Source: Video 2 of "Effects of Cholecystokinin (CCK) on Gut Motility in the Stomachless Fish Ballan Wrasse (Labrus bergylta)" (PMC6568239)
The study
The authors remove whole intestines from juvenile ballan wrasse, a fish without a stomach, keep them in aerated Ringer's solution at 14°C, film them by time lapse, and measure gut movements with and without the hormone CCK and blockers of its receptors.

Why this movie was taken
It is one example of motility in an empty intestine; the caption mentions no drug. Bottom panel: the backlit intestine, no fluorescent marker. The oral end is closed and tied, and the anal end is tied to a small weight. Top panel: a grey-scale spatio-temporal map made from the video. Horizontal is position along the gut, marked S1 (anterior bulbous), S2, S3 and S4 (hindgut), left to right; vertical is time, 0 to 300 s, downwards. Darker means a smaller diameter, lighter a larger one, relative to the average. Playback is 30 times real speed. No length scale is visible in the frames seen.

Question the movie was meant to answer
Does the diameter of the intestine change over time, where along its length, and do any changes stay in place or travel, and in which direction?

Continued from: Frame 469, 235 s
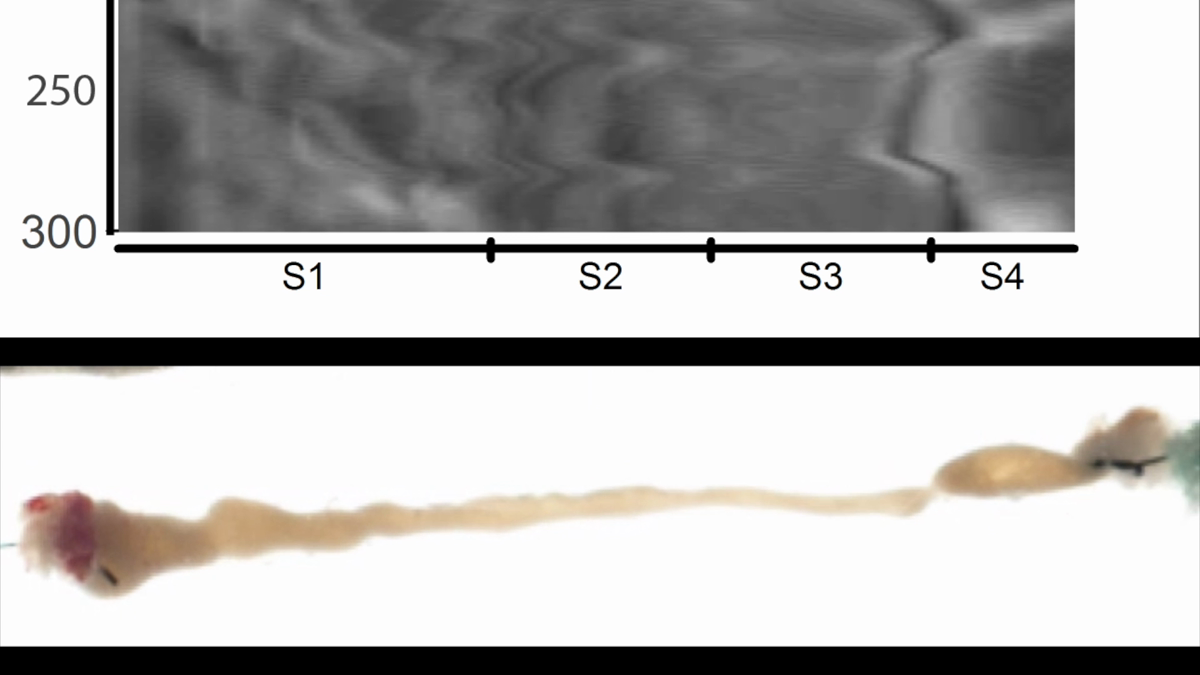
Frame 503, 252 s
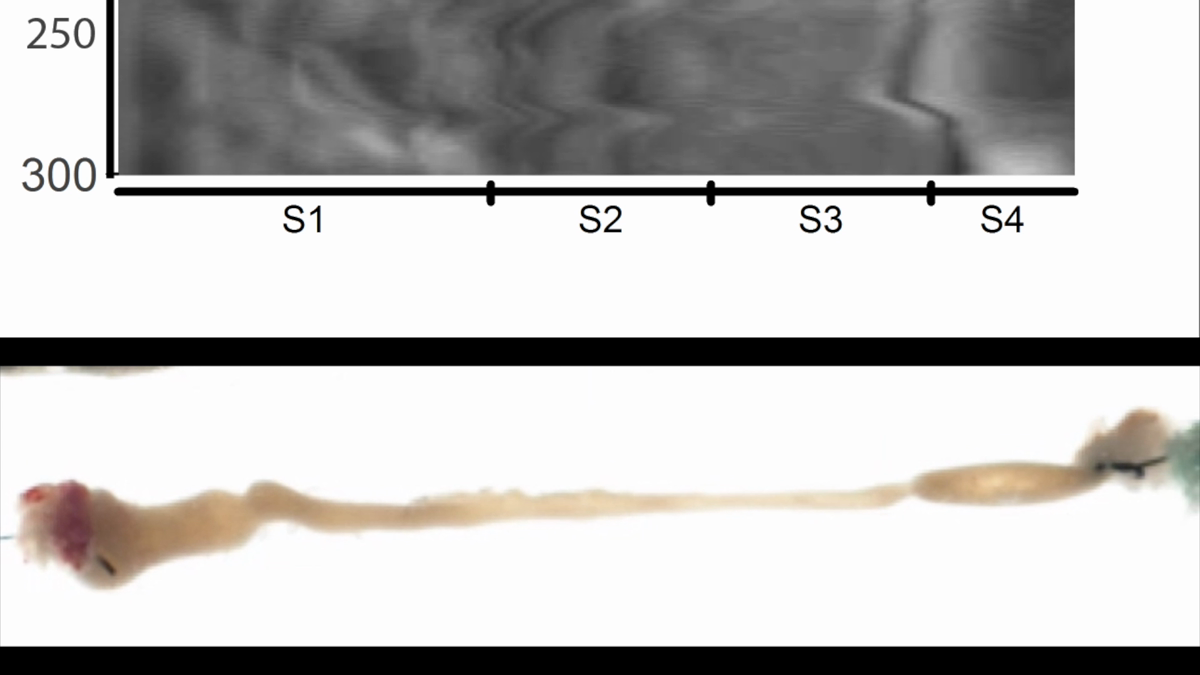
The anterior gut's ring contraction now travels analward along S1, but it seems to leave fluid behind it rather than push it all forward. The waist and the hump just ahead of it advance steadily through 252 s, while the wall between them and the oral sac widens into a thick tube. The hump shrinks as it goes, and S1 beyond it slims, its older small swelling fading by about 243 s. Circular muscle is probably relaxing behind the ring, and an incompletely closed waist would let fluid leak back toward the oral sac. A broad new narrowing is just beginning there by 252 s.

The S2 folds slide back oralward from about 238 s, while the junction, which stopped retreating at about 240 s, hardly moves. The slender tube between them therefore lengthens and thins again, as expected when its shortening relaxes. This makes the mid-gut slimmer and more folded, and some fluid may also empty oralward.

The hindgut regains most of its length by about 240 s and then mainly slims. The hump keeps moving analward while nearby mid-gut tissue moves oralward, so it is not being dragged. The bend just oral to the junction straightens, making lasting backflow there less likely and favouring temporary gathering of the wall. On the map, the next hindgut shortening lies ahead, near 270 s.

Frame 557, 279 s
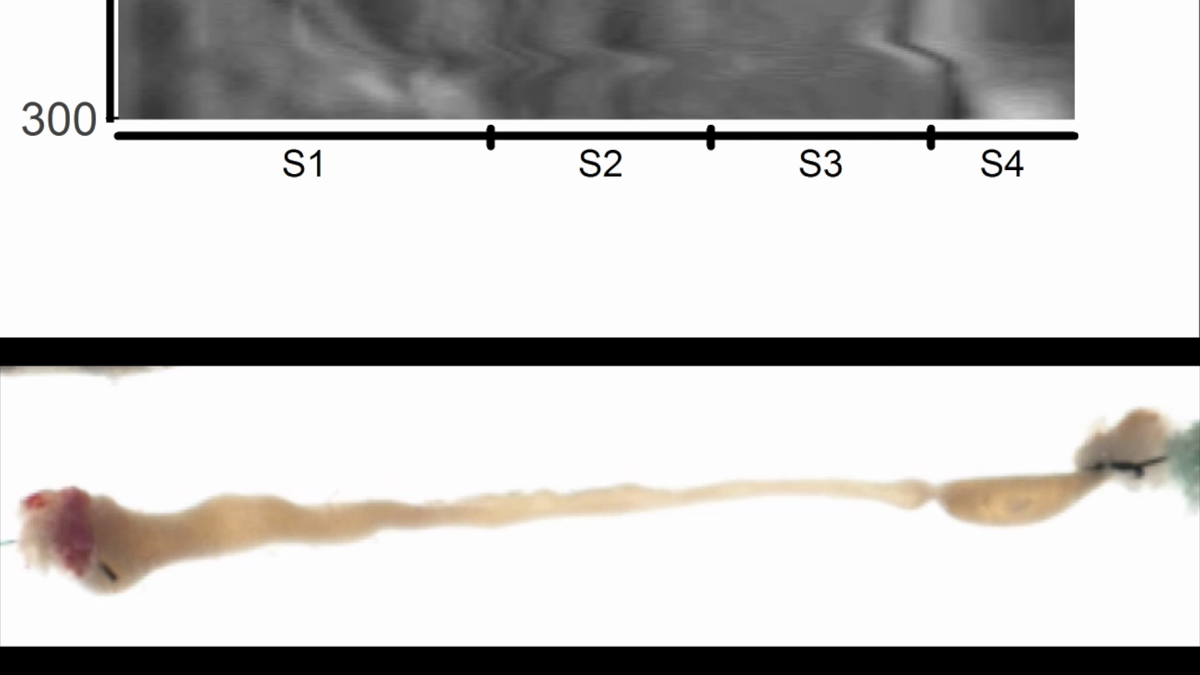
The hindgut begins another shortening, and its junction again closes tightly just before it. The spindle rests and lengthens slightly until about 271 s, then draws up by 279 s into a shorter, deeper sac, probably as longitudinal muscle contracts around trapped fluid. The junction narrows from about 265 to 270 s while a small bulge gathers on its oral side, repeating the pattern seen before the first, second and third shortenings and strengthening the idea of a sphincter ring. The bulge then moves analward with the junction, matching the map's light streak. Fluid squeezed from the closing ring, a little backflow, or gathered slack wall could each explain it.

In S1, the hump keeps advancing until about 274 s while the junction drifts oralward until about 271 s, so this is still a propagated wave. It then flattens into a long taper as the hindgut and the S2 folds move analward together, probably by stretch and by fluid spreading forward. A broad waist behind the oral sac deepens in place from about 255 s and is tightest near 267 s, about 36 s after the last one, while distal S1 narrows in place at almost the same time. The anterior rhythm therefore continues, but without a sharp ring. Hindgut shortenings remain less regular than this rhythm, suggesting separate drives that interact mechanically.

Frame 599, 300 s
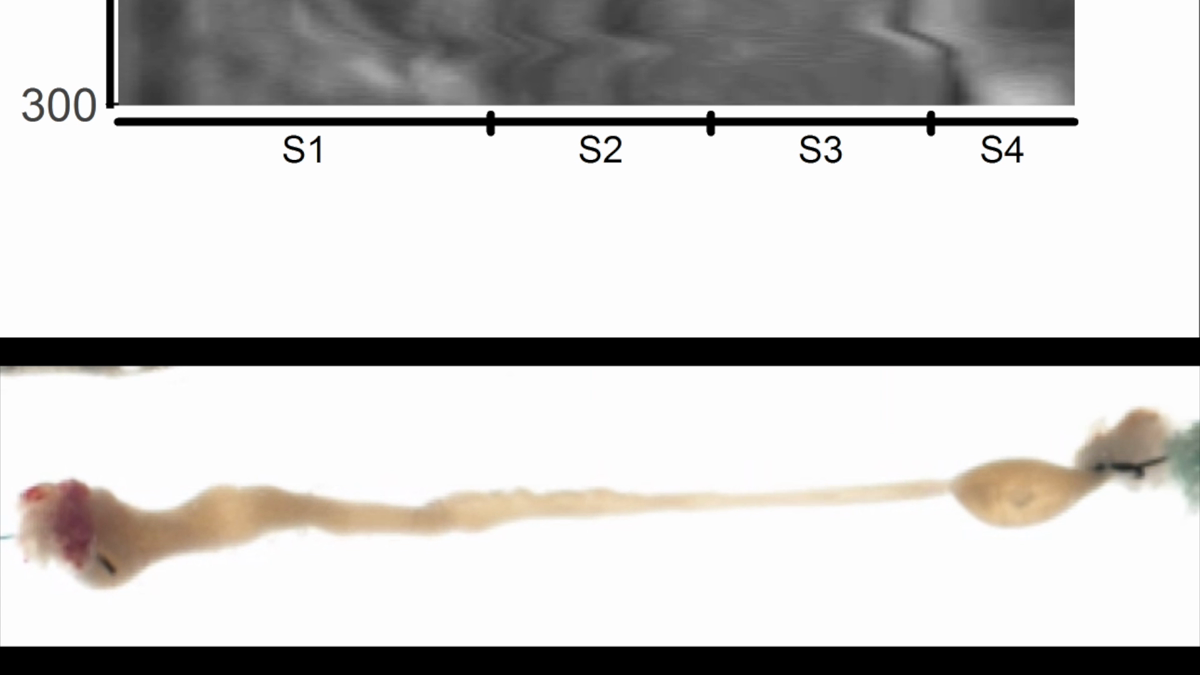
The hindgut carries this shortening through to a rounder bulb while distal S1 fills and then begins to empty, and the two ends remain coupled mainly through the tube between them. The hindgut pauses near 282 to 285 s, then shortens further; the junction moves analward until about 293 to 296 s and nearly stops. From about 280 to 290 s the S2 folds slide oralward at the same time, so the slender S3 wall is stretched from both ends, drawn straight and thin. Longitudinal pulling by the hindgut together with relaxation of S2 and S3 would explain this. The small bulge oral to the junction is gone by 289 s; entry into the hindgut or simple stretching could explain that.

In S1, the long taper changes within a few seconds, by 286 s, into a fuller, bent pouch ending in an abrupt step. It is widest near 290 s and slims again by 300 s. Fluid arriving in slack wall probably explains this; part of it may return from S2 as the folds slide back, and tissue pushed oralward could also bend the tube. The step then moves analward farther than the junction does, suggesting continued advance, but the straightening bend helps carry it. The waist behind the oral sac stays broad, so no sharp new ring has formed.

Across the recording, anterior waves travel analward locally, but no contraction visibly sweeps the whole intestine.

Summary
The isolated intestine keeps moving without the brain, using separate anterior and hindgut programmes joined mechanically by the tube between them. In S1, the bulbous, circular muscle probably makes rings on a steady rhythm. The waist behind the oral sac is tightest at about 32, 71, 114, 150, 189, 231 and 267 s, roughly every 40 s. Distal S1 narrows in place at the same interval. The first waist hardly travelled, the second crept analward, and those of about 114 to 231 s sent increasingly clear waves down S1; the last again stayed in place. Fluid probably filled S2 at about 102 to 110 s. The wall behind the rings often widened, so some fluid probably leaked back.

The hindgut shortened at about 13 to 30 s, 105 to 131 s, 201 to 229 s (two bursts) and from 271 s to the end, lengthening between episodes. Longitudinal muscle probably contracts around trapped fluid. The first shortening pulled the mid-gut analward and its relaxation let it recoil. Later, the S2 folds also surged analward, near 111, 148 and 237 s, farther than the junction or against it, as the tube between shortened and thickened. That tube is therefore probably not just a passive rope. Transfer across the junction was never proven.

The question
The diameter clearly changes over time. In S1, narrowings and swellings travel analward, as the map's slanted bands and the successive profiles show. Other changes largely stay in place: the first and last waists, the rhythmic narrowing of distal S1, the standing mid-gut narrowing at about 165 to 200 s on the map, and the hindgut widening, although its oral edge moves. Mid-gut bands that slant either way mostly record moving tissue; I saw no convincing retrograde contraction. No contraction sweeps the whole gut. The movie answers clearly for S1 but only partly for S2 and S3, where pulling, filling and active shortening overlap. In related work on this species, contractions also ran analward more often in S1 than in the other segments (PMC7877642). Another empty intestine filmed in the same study barely moved, so this vigour is not universal, and the movie cannot test CCK.

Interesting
First, the hindgut widens as it shortens, so a light map band may mean longitudinal contraction rather than circular relaxation. I am confident of the coupling, less so of the muscle responsible, and the hindgut also rolls, which alters its apparent width. Tracking surface marks from two sides while measuring pressure would separate these.

Second, a tight junction with a small bulge on its oral side precedes all four shortening episodes (about 9, 103, 192 and 270 s), and the bulge flattens before or during each. A sphincter with distension-triggered contraction would fit. I am fairly confident of the association but not of cause: the junction is also tight in long quiet periods, and a similar bulge appears during hindgut release near 145 to 153 s. Dyed fluid, local pressure recording and muscle histology would test this.

Third, the anterior rhythm holds near 40 s for seven cycles, while hindgut shortenings start about 70 to 100 s apart. Separate pacemakers are plausible but tentative from one gut. Longer recordings, tetrodotoxin to block nerves, inhibitors of Cajal-like cells, and cutting the gut between the regions would test independence.

